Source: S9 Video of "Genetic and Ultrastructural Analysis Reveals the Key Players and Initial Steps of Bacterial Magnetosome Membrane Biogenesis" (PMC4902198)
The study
The authors use mutants, cryo-electron tomography and inducible gene expression to study how the bacterium Magnetospirillum gryphiswaldense, a helical cell, makes magnetosomes, which are membrane-bounded magnetic crystals.

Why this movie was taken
Tomography gives only static views with coarse time sampling, so the authors filmed living cells after switching on one magnetosome protein. The strain lacks its own mamB gene and carries mamB-egfp under an IPTG-inducible lac promoter. Cells were induced with 2 mM IPTG and sealed under 1% oxygen on an agarose pad with growth medium and 3 mM IPTG, at 30°C. Only the fluorescence channel is shown, in grey: bright signal is MamB-EGFP, a fusion to a magnetosome membrane protein. Single panel, several cells in the field, one frame every 15 min for 24 h; time 0 is about 15 min after induction. No printed clock or scale bar. Sideways drift was corrected by software, which probably explains black borders in some frames.

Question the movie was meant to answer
When does MamB-EGFP signal become visible after induction, where in the cells is it, and how do its brightness and arrangement change over time, if at all?

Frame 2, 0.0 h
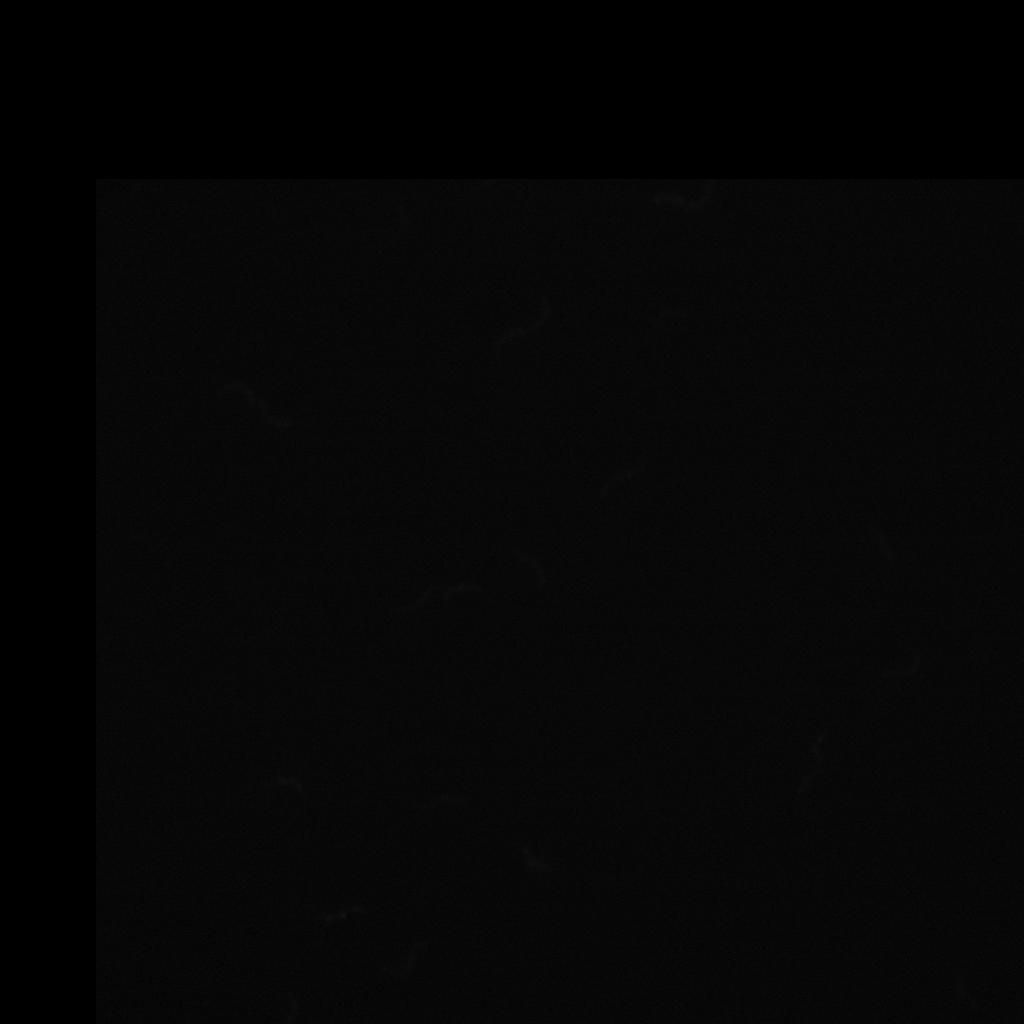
Magnetospirillum gryphiswaldense is a helical bacterium that builds magnetosomes, membrane compartments in which magnetite crystals grow. From other work, these compartments arise from the inner membrane and are lined up along the cell by the actin-like filament MamK. MamB belongs to a family of metal-ion transporters, but it is also needed to form the compartment membrane itself, so cells lacking mamB make essentially no normal magnetosomes. Their other magnetosome genes are still present, so supplying MamB should restart assembly from a nearly empty state. Here IPTG releases the lac promoter, and MamB-EGFP reports where the new protein goes. The 1% oxygen suits magnetite formation, yet EGFP needs oxygen to become fluorescent, so signal may lag behind synthesis.

About 15 min after induction, most cells have accumulated little or no detectable MamB-EGFP. They are just distinguishable as scattered, wavy outlines consistent with their helical shape, with weak signal spread along their length. This could be autofluorescence, slight promoter leakage or the first fusion protein, and the frame cannot separate these. One short cell near the lower left is already faintly beaded, with one focus clearly above the noise, and a few others have marginal ones. A rare cell may therefore be gathering its first MamB, but no cell carries a chain.

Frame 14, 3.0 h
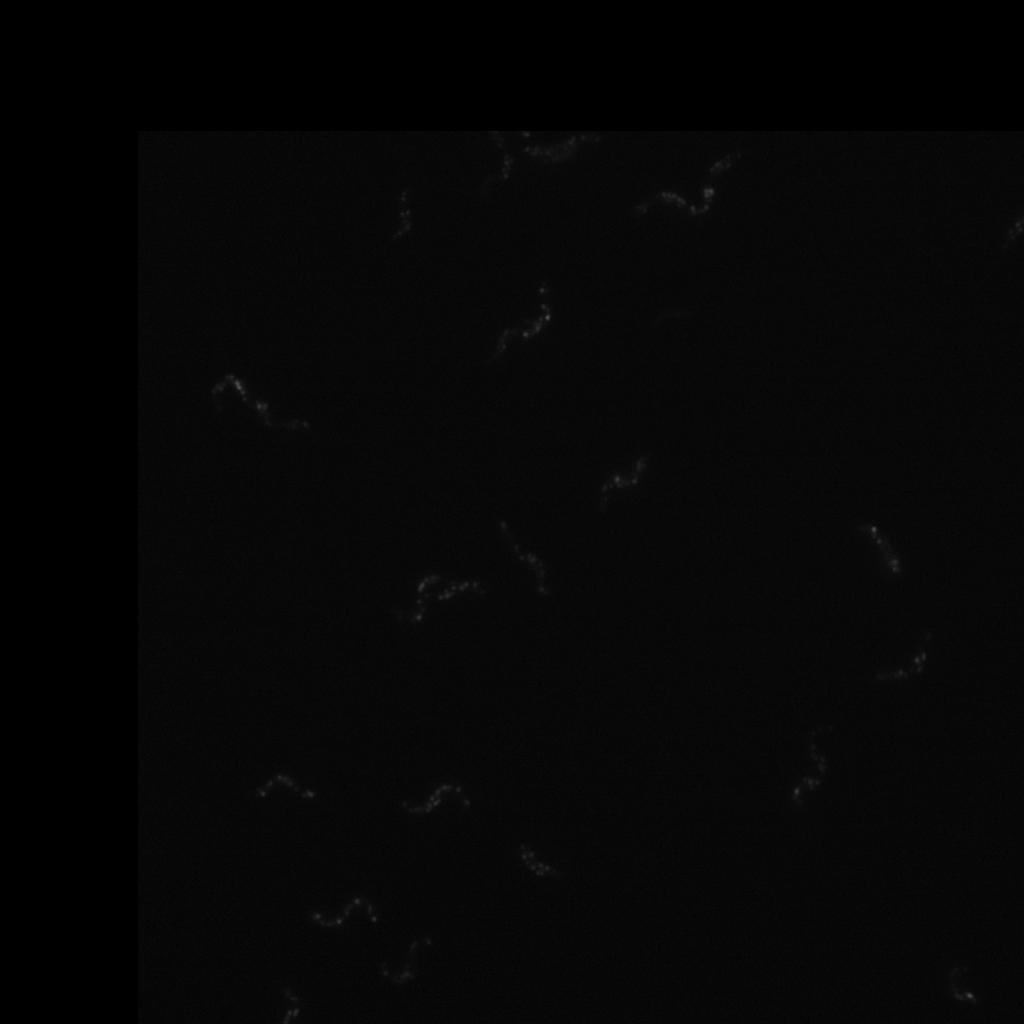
The cells are now making MamB-EGFP and concentrating it at many separate sites along their membranes. Foci come early: about half of 19 cells have at least one weak focus by 0.5 h, 14 by 1 h and all but one by about 2 h, while signal between the foci rises only slightly. By 3 h expressing cells carry roughly nine detectable foci each. MamB therefore seems to gather soon after synthesis, probably by binding other magnetosome proteins already in the inner membrane, rather than first filling it evenly. EGFP maturation in low oxygen may hide a short earlier stage.

The foci follow the helical cell from near one end to the other, with no single compact midcell chain. This fits assembly starting at many places, though fluorescence cannot show whether a focus is a flat protein patch, an invagination or a cluster of compartments.

Brightness varies between cells. One cell stays smooth and near the level that all cells showed at the start, while the others brighten severalfold, so most of that starting glow was probably autofluorescence. It is either not expressing MamB-EGFP or dead; poor focus is also possible.

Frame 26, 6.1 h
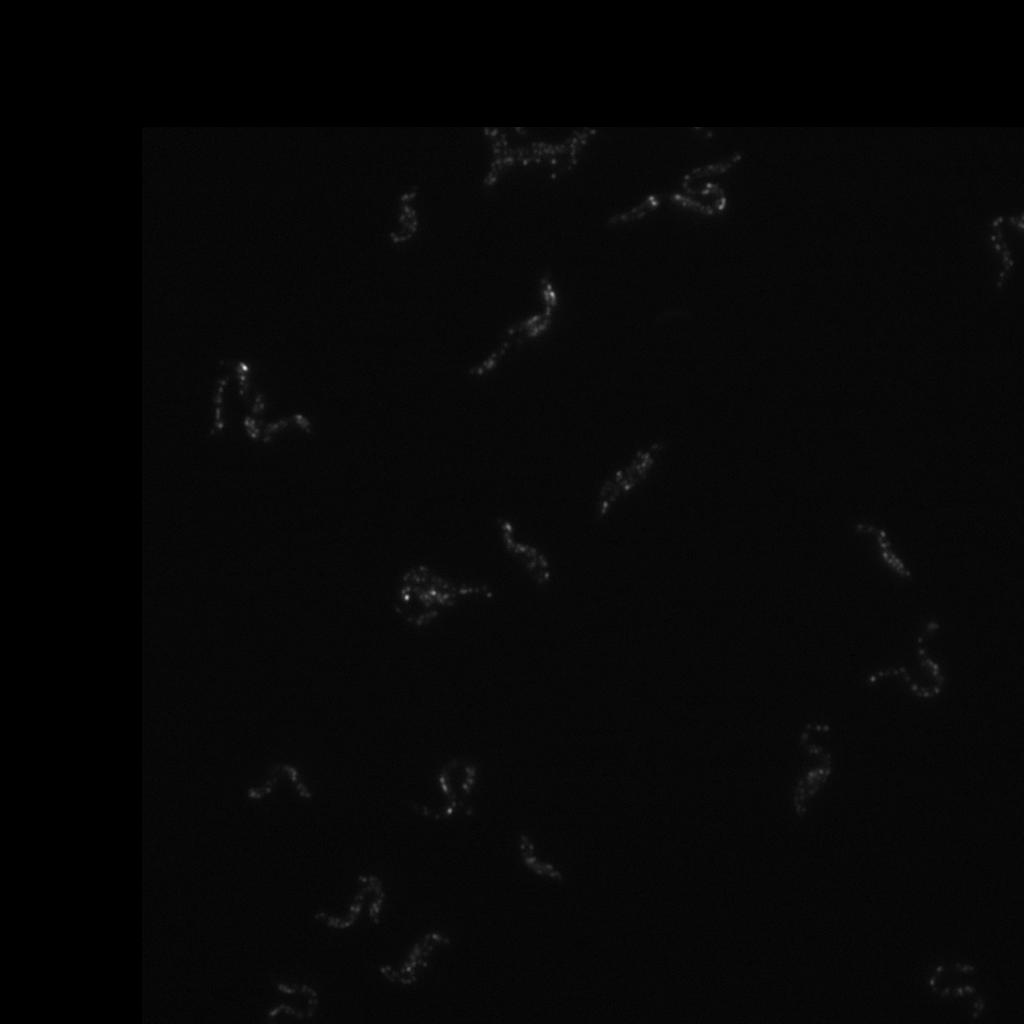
The cells are now growing while they keep making MamB-EGFP, and synthesis outpaces the dilution that growth brings. Most helices lengthen, bend or fold back beside themselves or a sister, yet signal per cell rises steadily from 3 to 6 h. Near the top, a gap flanked by bright foci shows within one long cell, or unseparated pair, in this last frame only. It could be a forming division site, but one frame cannot separate division from foci that have shifted apart.

The added MamB goes into more foci as well as brighter ones, and these still extend nearly from pole to pole. New membrane is therefore probably gaining assembly sites as the cell elongates, although splitting or movement of older foci cannot be excluded at this sampling. The brightest patches often lie where cells overlap or fold, so they need not mark larger assemblies. No compact midcell chain is evident.

The one faint cell has neither brightened nor clearly grown, so it may be inactive or dead rather than merely expressing less; poor focus remains possible.

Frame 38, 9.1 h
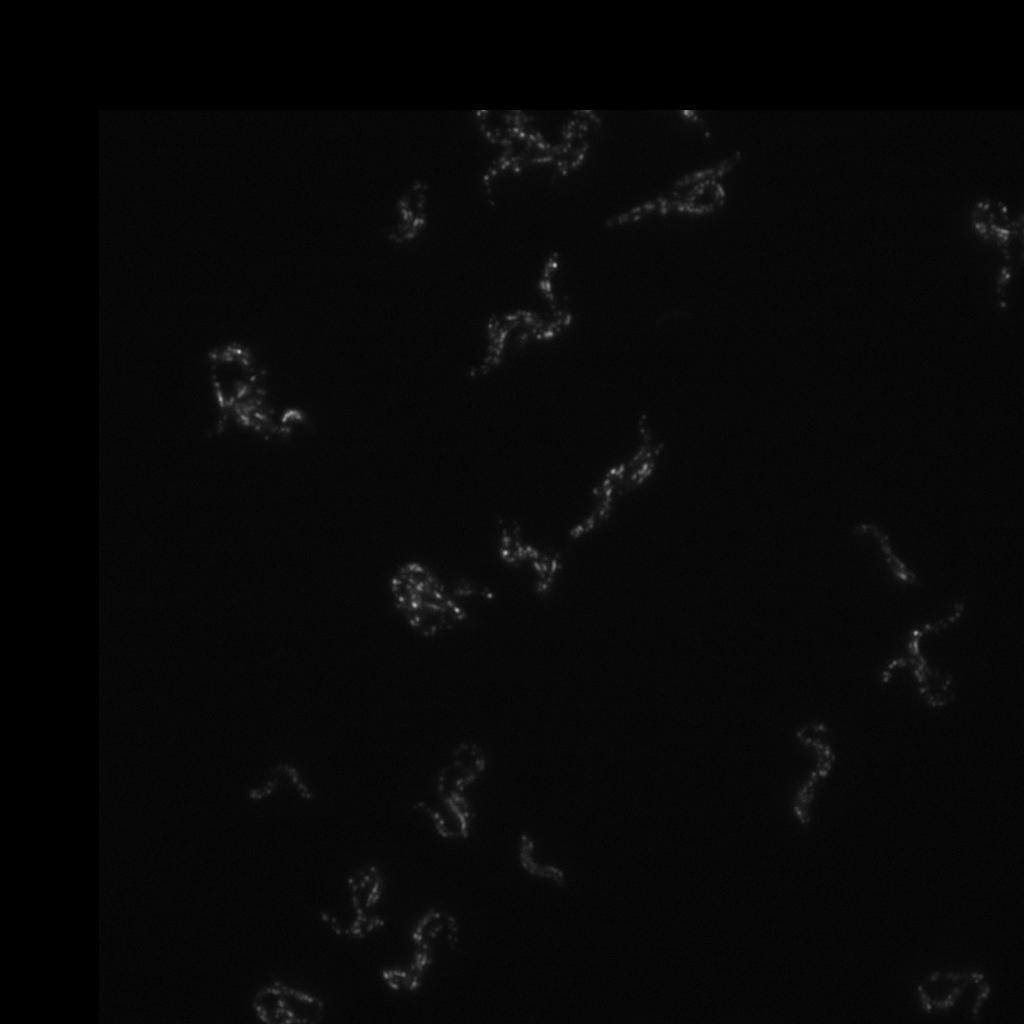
The population is splitting into cells that keep growing and making MamB-EGFP and a few that have nearly stopped growing. Growing helices lengthen, coil over themselves or pack beside probable sisters, and gain brightness gradually, with many foci still spread along their length. Three cells, the arched one at lower left, the short bent one nearby and one near the right side, change outline little. The arched and right-hand cells hold a nearly steady signal, so new synthesis there is low or only offsets bleaching. The bent cell still brightens by about a third, yet its signal becomes smoother. The right-hand cell also looks smoother. Some MamB may be staying outside assemblies in these cells, although focus drift is also possible.

In some growing cells, MamB now also appears in short streaks, clearest by 9.1 h in the left-hand cluster and a coiled cell below. Neighbouring sites may be lining up, perhaps along MamK, but blurred or overlapping foci could look similar, and no single midcell chain has formed.

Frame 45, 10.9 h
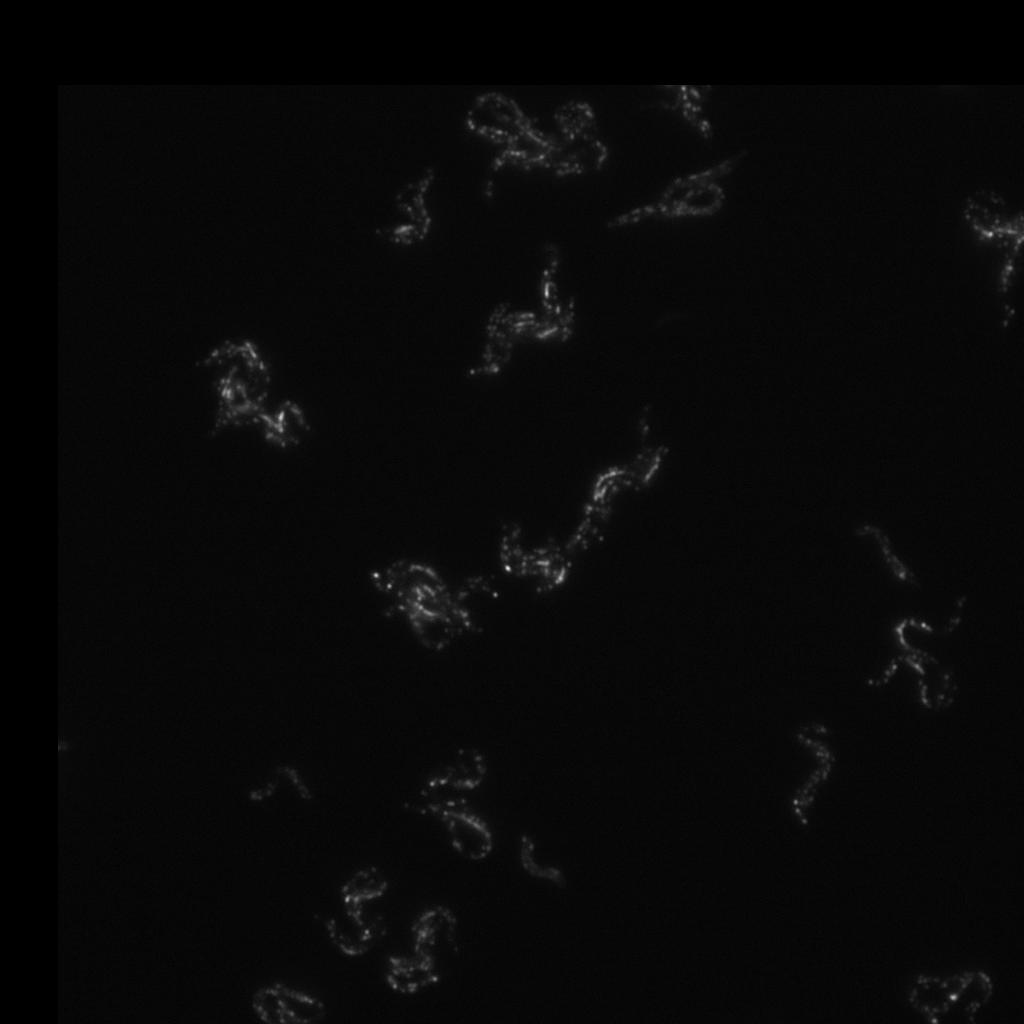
Growing cells are now arranging more of their MamB-EGFP into short linear arrays, on top of the scattered foci. Streaks strengthen gradually and are clearest from about 10.4 h in the upper-centre cells, the diagonal pair and the left-hand and central clusters. They run mostly along the local cell axis, while neighbouring foci stay sharp, which makes blur a weaker explanation than I allowed earlier. MamB-bearing compartments are probably being aligned, and MamK, still encoded in this strain, is the likely scaffold. New MamB filling the spaces between sites, or overlapping sisters, could also contribute. The arrays remain short and many, without one continuous midcell chain.

Growth continues: the diagonal cells lengthen into contact with their lower neighbour, and the small bent cell at upper left extends. The three stalled cells keep their outlines, dim by about a tenth and form no clear streaks, and an S-shaped cell at right also stops growing and begins to dim. The looped cell at upper right keeps its outline while its foci become smoother, so it may have stalled too, although local defocus is possible.

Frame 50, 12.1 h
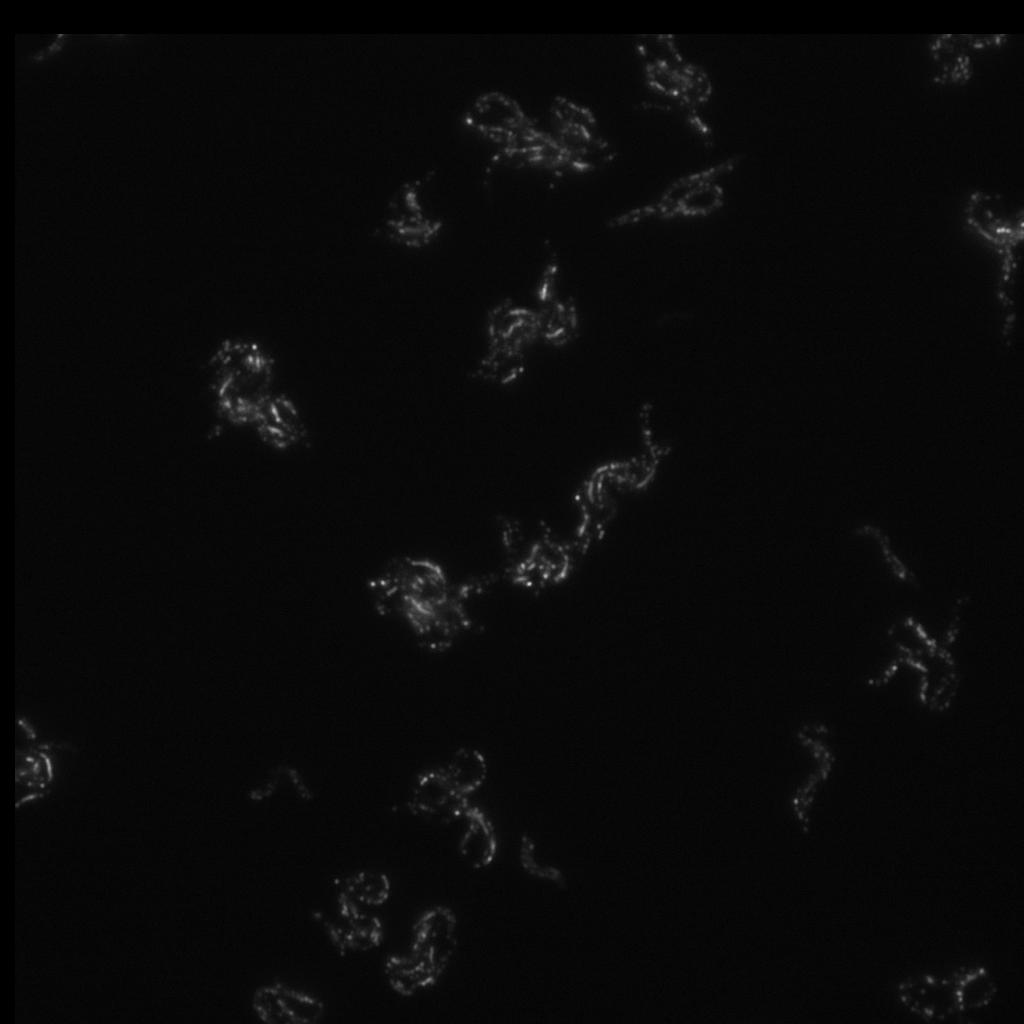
Growing cells keep drawing MamB-EGFP into linear arrays while they go on making the protein. Within about 1.3 h the growing groups gain roughly 15 to 35% in total signal, so accumulation and rearrangement proceed together. By 12.1 h curved streaks follow the body of the diagonal pair and the upper edge of the central cluster, and the small partner in the left-hand cluster holds nearly parallel streaks. A cell brought into view at the left edge by drift also carries arrays. Curved arrays would fit compartments held along the bending cell by MamK, though MamK itself is not seen and parallel streaks may belong to overlapping sisters. Scattered foci remain, including two bright ones near one tip of the central cluster that persist through this interval, so alignment is incomplete.

The cells are still growing mainly by coiling: the upper-centre and small upper-left cells fold into tighter bundles. The stalled cells keep their outlines and dim slightly, as expected if little new MamB is made. Foci in the looped cell sharpen again without growth, so their earlier smoothing was probably defocus.

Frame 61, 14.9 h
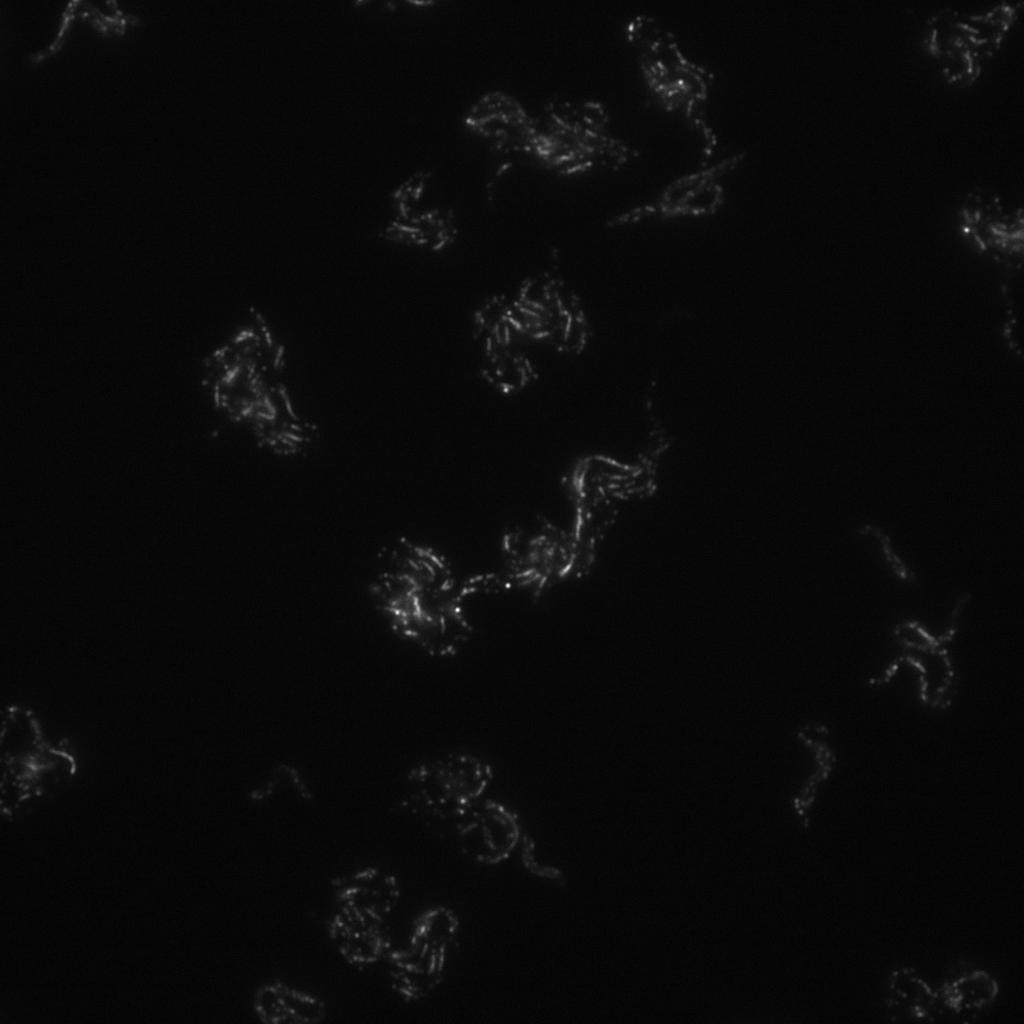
Growing cells have now moved much of their MamB-EGFP into short linear arrays, and their accumulation is coming to an end. The upper-centre, diagonal and central groups still gain about 20 to 35% in total signal and then level off near 14 to 15 h. The left-hand cluster peaks at about 13.4 h and has lost about a tenth by 14.9 h. In the upper-centre, left-hand and central clusters, blurred mixtures of foci give way over the interval to many separate short rods, often side by side. Each rod may be one array in one of several packed sisters or coils; without cell outlines I cannot count arrays per cell or tell whether divisions produced them. The diagonal pair develops a longer, nearly continuous line along its body, from about 13 h. MamK-guided alignment of compartments still fits best, though filling between sites or overlap remains possible.

Bright foci are not all fixed: the two at the tip of the central cluster are no longer a distinct pair, while others appear nearby.

The clusters broaden, and one growing coil now touches the short bent cell. The stalled cells keep their outlines and form no clear rods, so in this field arrays form mainly in cells that are actively growing.

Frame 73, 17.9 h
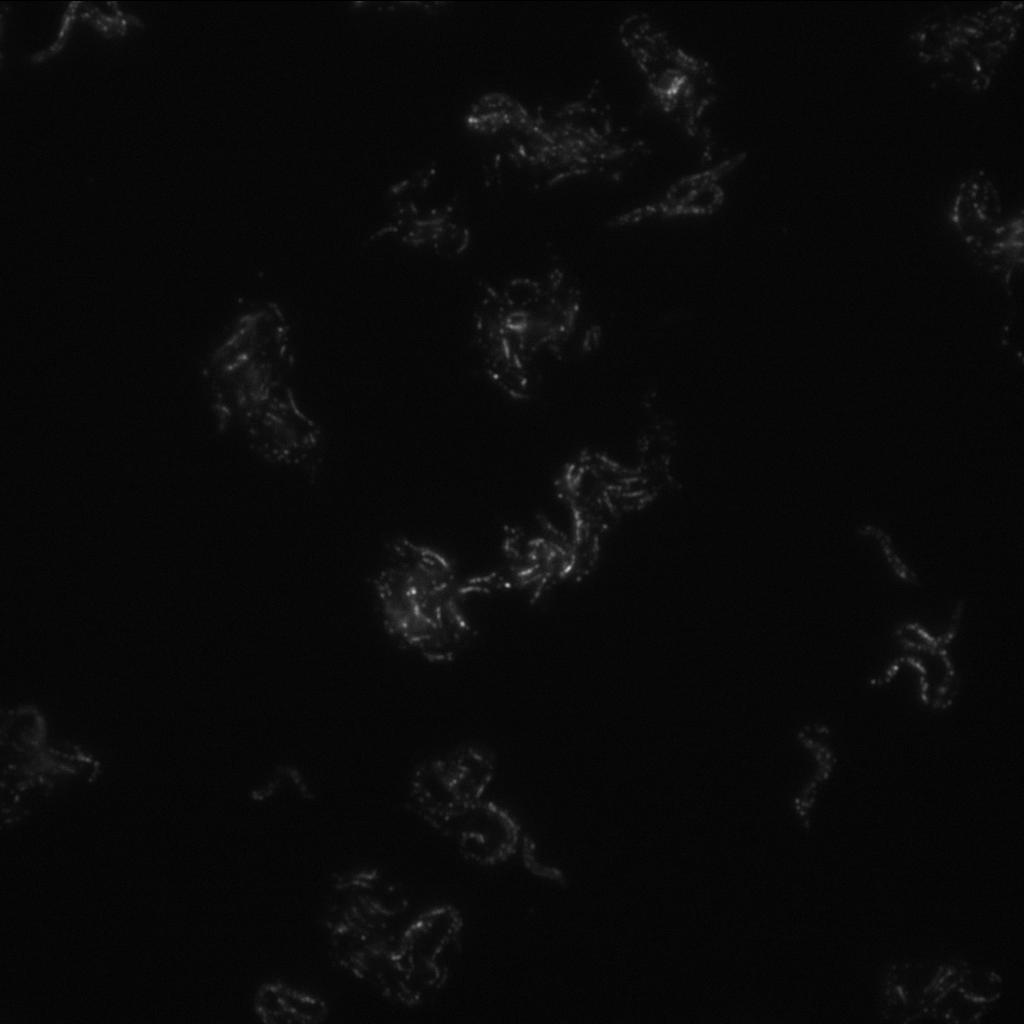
MamB-EGFP is now being lost from some growing clusters, not only spread over more membrane. From 14.9 to 17.9 h the left-hand cluster loses just over a quarter of its total signal, the upper-centre cluster almost a fifth and the small upper-left coil about two fifths. The looped, arched, right-hand and forked cells, with fixed outlines, lose only 5 to 7% under the same illumination. Bleaching alone should dim both groups alike, and dilution by growth would leave a cluster's total unchanged. Synthesis has therefore probably slowed while older fusion protein is broken down or its signal is otherwise lost. Clusters piling up out of the focal plane could account for part of the loss and for their growing haze. The central cluster and diagonal pair lose less than a tenth, so the decline is uneven between neighbours.

The arrays persist but are being rearranged. From about 15.4 h the upper part of the diagonal pair's long line breaks into shorter rods, perhaps as growth or division splits the array, or as overlapping sisters shift. At lower right, two coils become a broader bundle of near-parallel streaks. No midcell chain is resolved.

The forked cell at right keeps clear streaks without growing over this interval, so maintaining arrays does not require growth.

